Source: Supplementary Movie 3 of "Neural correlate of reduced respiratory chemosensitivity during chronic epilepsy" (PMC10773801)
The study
The authors induce epilepsy in adult male C57BL/6J mice with kainic acid (KA) injected into the hippocampus, and image neurons of two brainstem nuclei, the RTN (breathing) and RVLM (cardiovascular), through an implanted GRIN lens and head-mounted miniature microscope in freely behaving mice.

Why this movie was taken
About 8 weeks after the first KA injection (0.3 µg), a mouse received a 3-fold lower dose (0.1 µg). RVLM neurons express the calcium sensor GCaMP6s (synapsin promoter; brighter when calcium rises). Top right: motion-corrected, filtered greyscale image through the lens (600 µm diameter), with coloured outlines around selected cell bodies. Top left: fluorescence traces of four selected cells, colours matching the outlines. Bottom left: simultaneous EEG (white). Bottom right: empty software panel. Traces are drawn in full from the start. Imaging about 10 frames/s on average before downsampling; playback 8x. Time axis 0–300, probably seconds; no scale bar. Identification rests on file order.

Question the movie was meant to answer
After low-dose KA in a chronically epileptic mouse, what do RVLM neurons do relative to the EEG?

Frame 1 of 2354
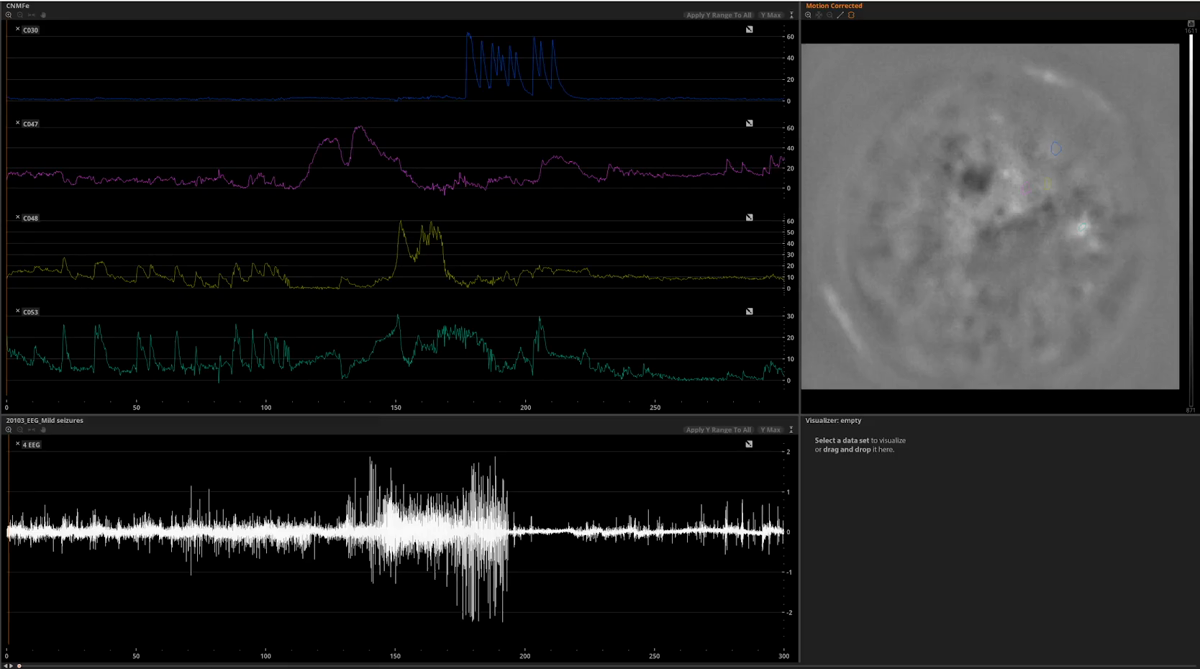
The RVLM is a medullary cell group whose excitatory neurons, including the adrenergic C1 cells, project to the spinal cord and set sympathetic drive to heart and vessels; baroreflex inhibition normally restrains them. The synapsin promoter does not select for these cells, so the neurons filmed here may be presympathetic, local inhibitory or other types. When they fire, calcium enters and GCaMP6s brightens, with a slow decay that blurs individual spikes. The experiment asks whether a hippocampal network left hyperexcitable by earlier kainate, and now pushed by a low dose, can engage these distant neurons, probably through polysynaptic limbic, hypothalamic and midbrain routes.

At time zero the system is between seizures: the EEG is low in amplitude, and the large discharge lies ahead, at roughly 130–193 on the axis. The neurons are not uniformly silent. C053 sits in the brightest patch of tissue with its trace above its later minimum, C047 and C048 hold modest calcium levels, and the uppermost-trace cell is at baseline, indistinguishable from its surroundings. Because the traces are drawn in full, they already show that the four cells peak at different times, C047 beginning its rise before the high-amplitude EEG, which argues against one shared drive acting on all of them simultaneously.

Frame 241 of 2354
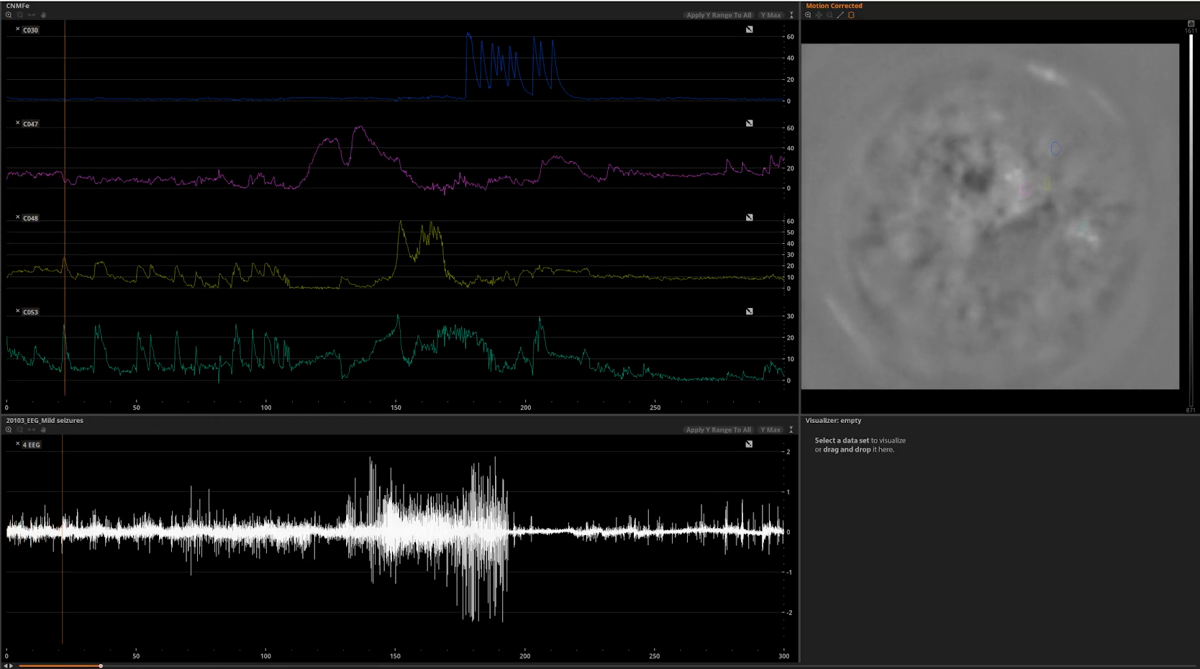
C053 and C048 show a shared calcium jump near 22 while the EEG is still low in amplitude. C053's signal first drifts down over about 20 s, from roughly 15 to 5 units, interrupted by a bump near 11 that C048 shares faintly. Near 22 it leaps to about 26, and C048 rises from about 16 to 27 at the same moment, with no obvious EEG discharge alongside. C047 falls from about 17 to 8 in the same seconds, and the uppermost-trace cell stays at baseline.

The paired rise could be brief common excitation tied to arousal, movement or an autonomic reflex rather than a seizure, and the fall in C047 could be inhibition. However, three neighbouring signals changing within one or two seconds is also what a shift of tissue under the lens would produce, so firing is not yet established. The tissue around C053 still looks dim only because the image lags the trace cursor slightly and shows the moment before the jump.

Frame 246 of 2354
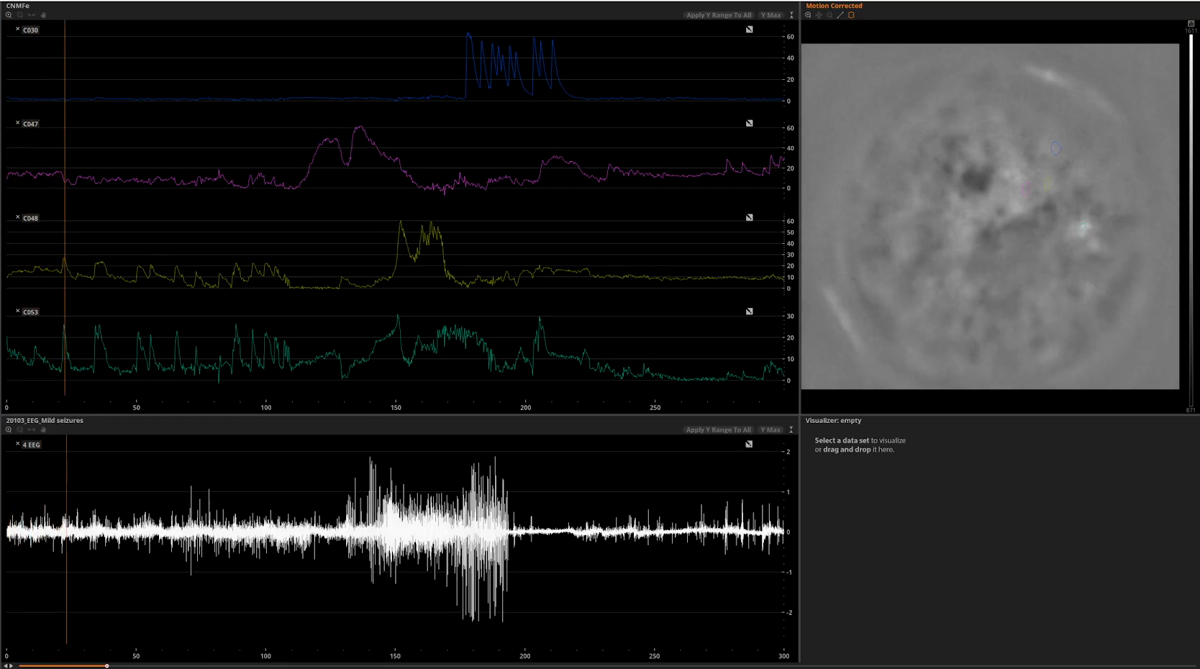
The tissue beneath the lens shifts at the moment C053 and C048 brighten, so this paired event probably includes movement of the mouse and cannot be read as firing alone. Between two image refreshes about 1.6 s apart, a compact spot brightens inside C053's outline, with a faint glow in C048. At the same time, paired bright and dark edges appear around the lens periphery, far from either cell, as happens when structures are displaced. In freely moving animals, deformation of the brain alone changes the fluorescence collected (PMC12214772).

A burst of spikes in C053 remains possible, because its gain exceeds what a sideways shift of the surrounding tissue would give. A change in depth could supply the difference, and movement could itself excite these neurons. The fading beside C047 is likewise better explained by displacement than by reduced firing in a neighbour. The uppermost-trace cell stays dark and the EEG remains low in amplitude, so no visible seizure discharge accompanies the event.

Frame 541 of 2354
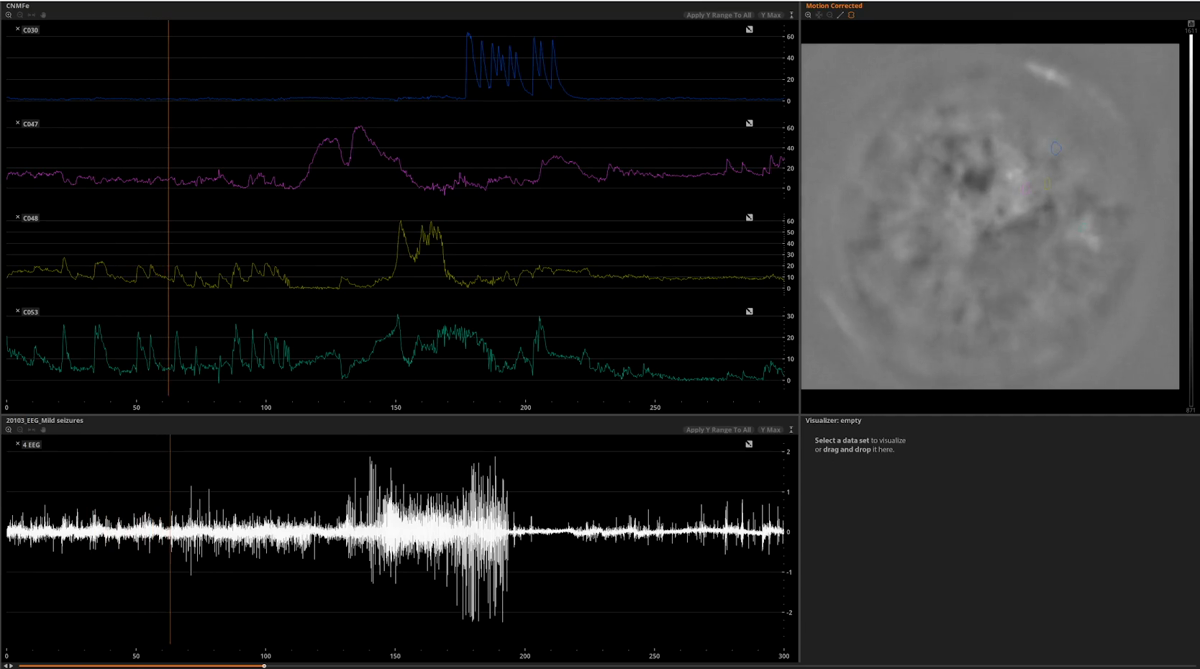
C053 and C048 keep brightening together in brief episodes, and each one comes with a shift of the tissue under the lens, which suggests that the mouse is moving intermittently. After the event near 22, both signals rise together around 35, 51 and 56 while the EEG shows no seizure discharge. The episode near 35 is the longest, lasting several seconds with more than one peak in C053. By about 62 C053 is back near its floor, and the compact glow inside its outline has faded.

The same pattern of displaced edges returns at the lens periphery each time, so the repetition does not by itself favour common synaptic input. Movement-related firing could still be present beneath the displacement, and the irregular gaps of roughly 5–16 s suit episodes of activity or arousal rather than breaths or heartbeats. C047 shows only small dips, which displacement can also cause, so they are poor evidence for reciprocal inhibition. The uppermost-trace cell stays at baseline.

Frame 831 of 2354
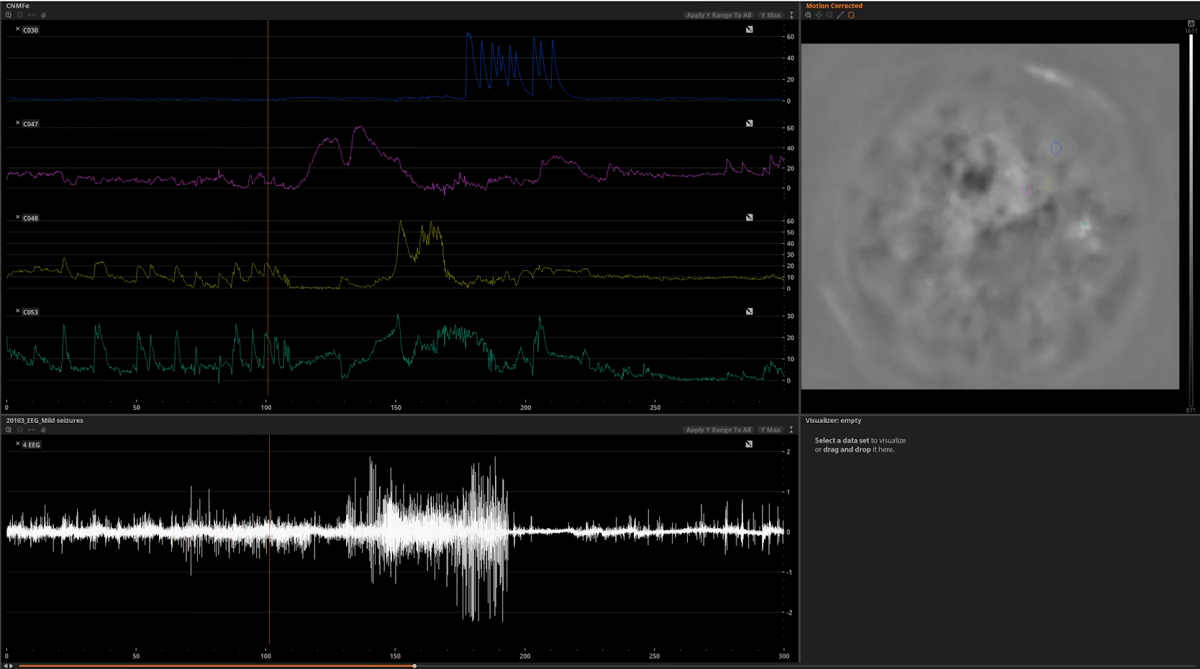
The mouse's movement-like episodes come closer together, and C053 and C048 again brighten with each. After shared transients near 66 and a smaller one near 73, both stay mostly low until about 88, then rise again near 88, 95 and 100. A compact spot has returned inside C053, with a fainter glow in C048. The tissue under the lens is now more restless than in the first minute, and its shifts coincide with the larger of these transients, so the closer spacing probably reflects more frequent movement or arousal. Stronger network drive as kainate acts could produce such restlessness, but this is a guess.

The EEG shows isolated larger deflections, roughly between 67 and 80, which could be interictal spikes or movement artefact. Only the small transient near 73 falls among them, so they do not trigger the larger ones.

C047 changes by only a few units, tending to dip as the other two rise, which the displacement can explain. The uppermost-trace cell stays at baseline.

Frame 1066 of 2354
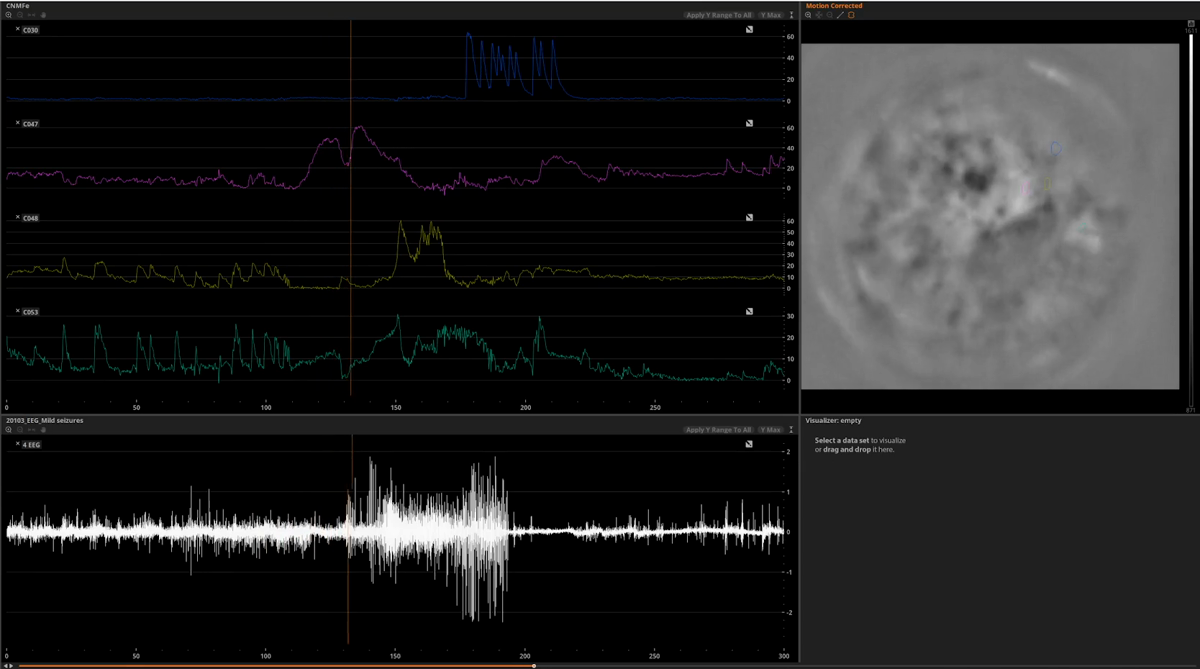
C047 becomes active before the seizure appears on the EEG, at a time when the tissue is unusually still. The shared C048 and C053 transients end near 109, C048 falls to its floor, and from about 110 to 128 the image is steadier than at any earlier time, which suggests that the mouse has stopped moving. From about 112 C047's calcium climbs over some ten seconds to a plateau near 48, and the brightening is a compact patch at its outline. With no displacement to mimic it, this is good evidence of sustained firing, beginning about 18 s before large EEG deflections start near 130–131. C053 also drifts upward.

Early drive and immobility might both come from a deep hippocampal focus this EEG misses, from a pre-seizure autonomic change, or from simple rest; one event cannot decide.

Near 129 the tissue shifts once. C047 halves, C053 drops to near zero and C048 makes a small bump, so displacement probably accounts for much of these changes and inhibition is not needed. C047 and C053 are now starting to recover, while the uppermost-trace cell remains at baseline.

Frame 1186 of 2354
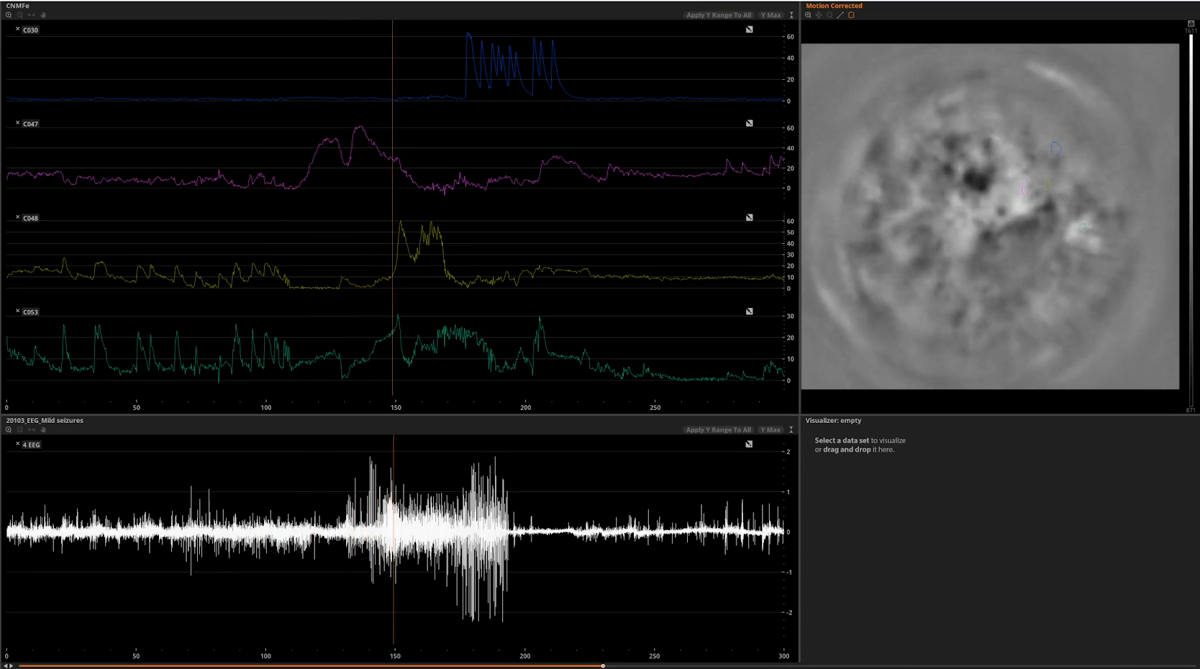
RVLM tissue as a whole brightens as the EEG seizure develops. Within about 4 s of the first large EEG deflections, contrast steps up across the field, and it is about 1.7 times its pre-onset level by 149. The tissue keeps its pattern and shows no displacement, so focus change is a poor explanation. Calcium rising in neuropil and out-of-focus neurons is more likely, although altered blood volume could contribute.

Against this background, C047 recovers from its dip, peaks near 136 and falls to roughly half by 149. A decline lasting more than ten seconds is slower than GCaMP6s decay alone, so C047 is probably reducing its firing through adaptation, synaptic inhibition or loss of drive. C053 climbs, most steeply around 140–143, when the EEG produces a cluster of large spikes, and C048 lifts off its floor from about 141. Both ramps may partly carry the tissue-wide rise.

The EEG passes to dense discharge by about 145, yet no cell follows individual spikes. The uppermost-trace cell stays at baseline.

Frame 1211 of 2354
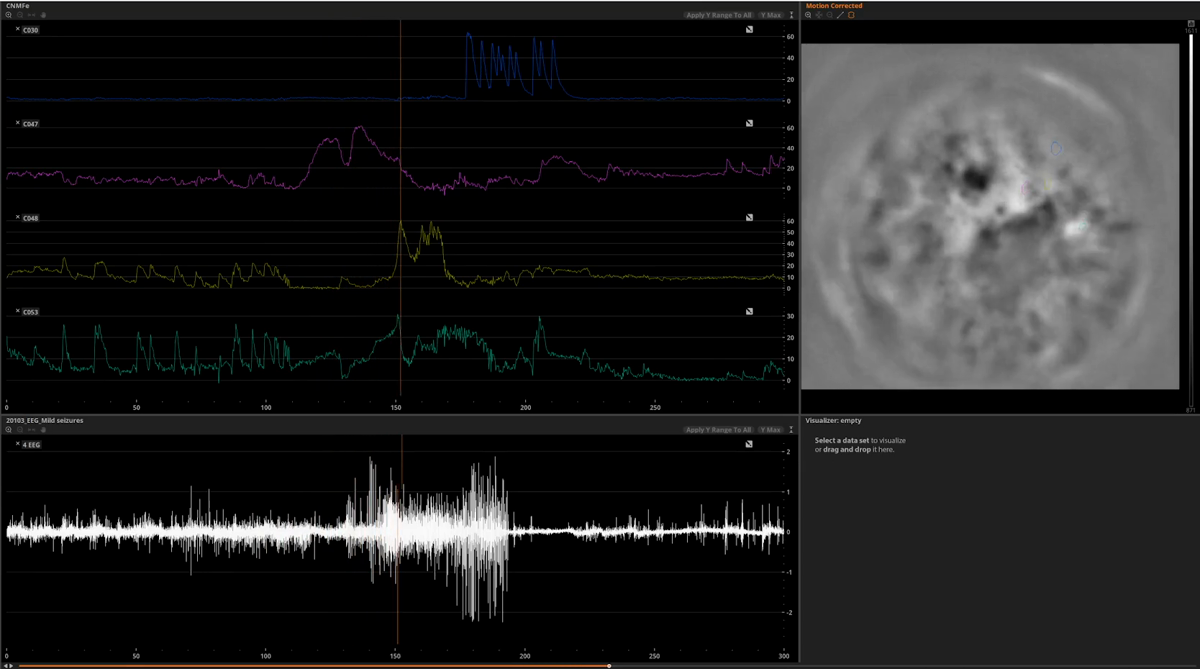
Seizure-time movement probably displaces the tissue just as C048's signal surges. Within about 2–3 s C048 climbs from about 12 to 60, a little over twice its largest earlier transient, and a glow appears inside its outline. This comes about 20 s after EEG onset, during dense discharge with no obvious new EEG feature. At the same moment the periphery shows the displacement that accompanied every large pre-seizure transient, now stronger. The earlier link between displacement and C048's signal would account for about half of the peak, and the doubled tissue brightness could supply the rest. Intense firing is therefore possible but not shown.

C053 peaks near 151, then falls by more than half in about 2 s, and its bright patch now lies beside its outline. A shift of bright tissue off the cell explains this better than inhibition, so the divergence of the two cells is not evidence of opposed drive. The abrupt shift, after some 20 s of still tissue, would fit the start of motor signs, although behaviour is not recorded. C047 keeps declining, while the uppermost-trace cell stays at baseline.

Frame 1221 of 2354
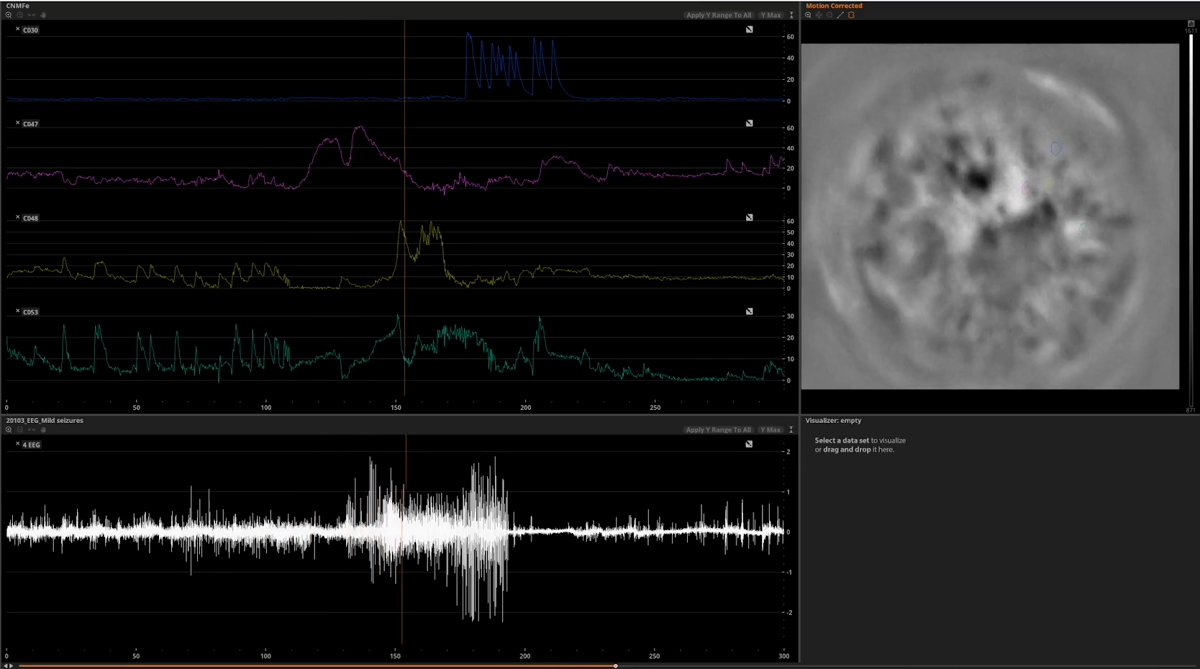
C048's surge is already waning, and C053 continues to dim. Over about 1.6 s C048's signal passes its peak near 152 and starts down, and the glow at its outline weakens. The tissue is still changing shape: structures far from the cells have moved by several micrometres or more, although the shift that first accompanied the surge is beginning to relax. A cell moving back out of focus would give this decline as readily as reduced spiking followed by GCaMP6s decay.

The bright patch that should belong to C053 remains beside its outline while the cell's trace nears its low, so misplaced tissue, rather than silence, may explain much of the drop. Tissue beside C047 brightens while C047's own trace keeps falling, which fits neuropil joining the field-wide rise.

The uppermost-trace cell stays at baseline. The EEG discharge remains dense, so C048's signal fades well before the seizure ends, but this is not yet evidence that the neuron stopped firing.

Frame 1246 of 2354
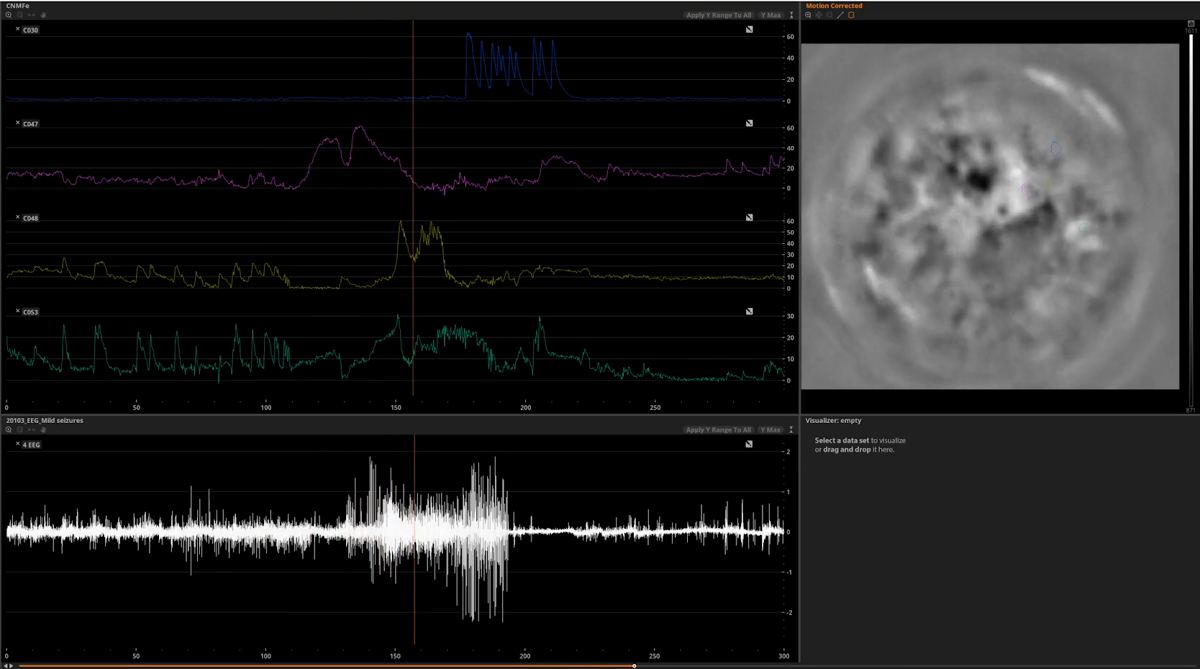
RVLM tissue reaches its brightest, at roughly twice its pre-seizure contrast, while C048's signal sinks and C053's begins to recover. Between about 153 and 157 C048 falls to less than half its peak, levelling near its largest pre-seizure value. Part of the tissue displacement relaxes over the same seconds, so the fall need not mean that firing stopped, and the remaining level may partly reflect the brighter surroundings.

C053 stops falling near 155 and turns upward as bright tissue moves back toward its outline. Its sudden drop is thus better explained by displacement than by inhibition or exhaustion. New bright arcs at opposite edges of the lens confirm that the field has changed shape.

C047 sinks close to its floor even though the tissue around it is bright, so this fall is unlikely to be a loss of light and probably reflects reduced firing. The uppermost-trace cell stays at baseline. The EEG discharge remains dense throughout, so the tissue-wide calcium signal peaks about 25 s after EEG onset.

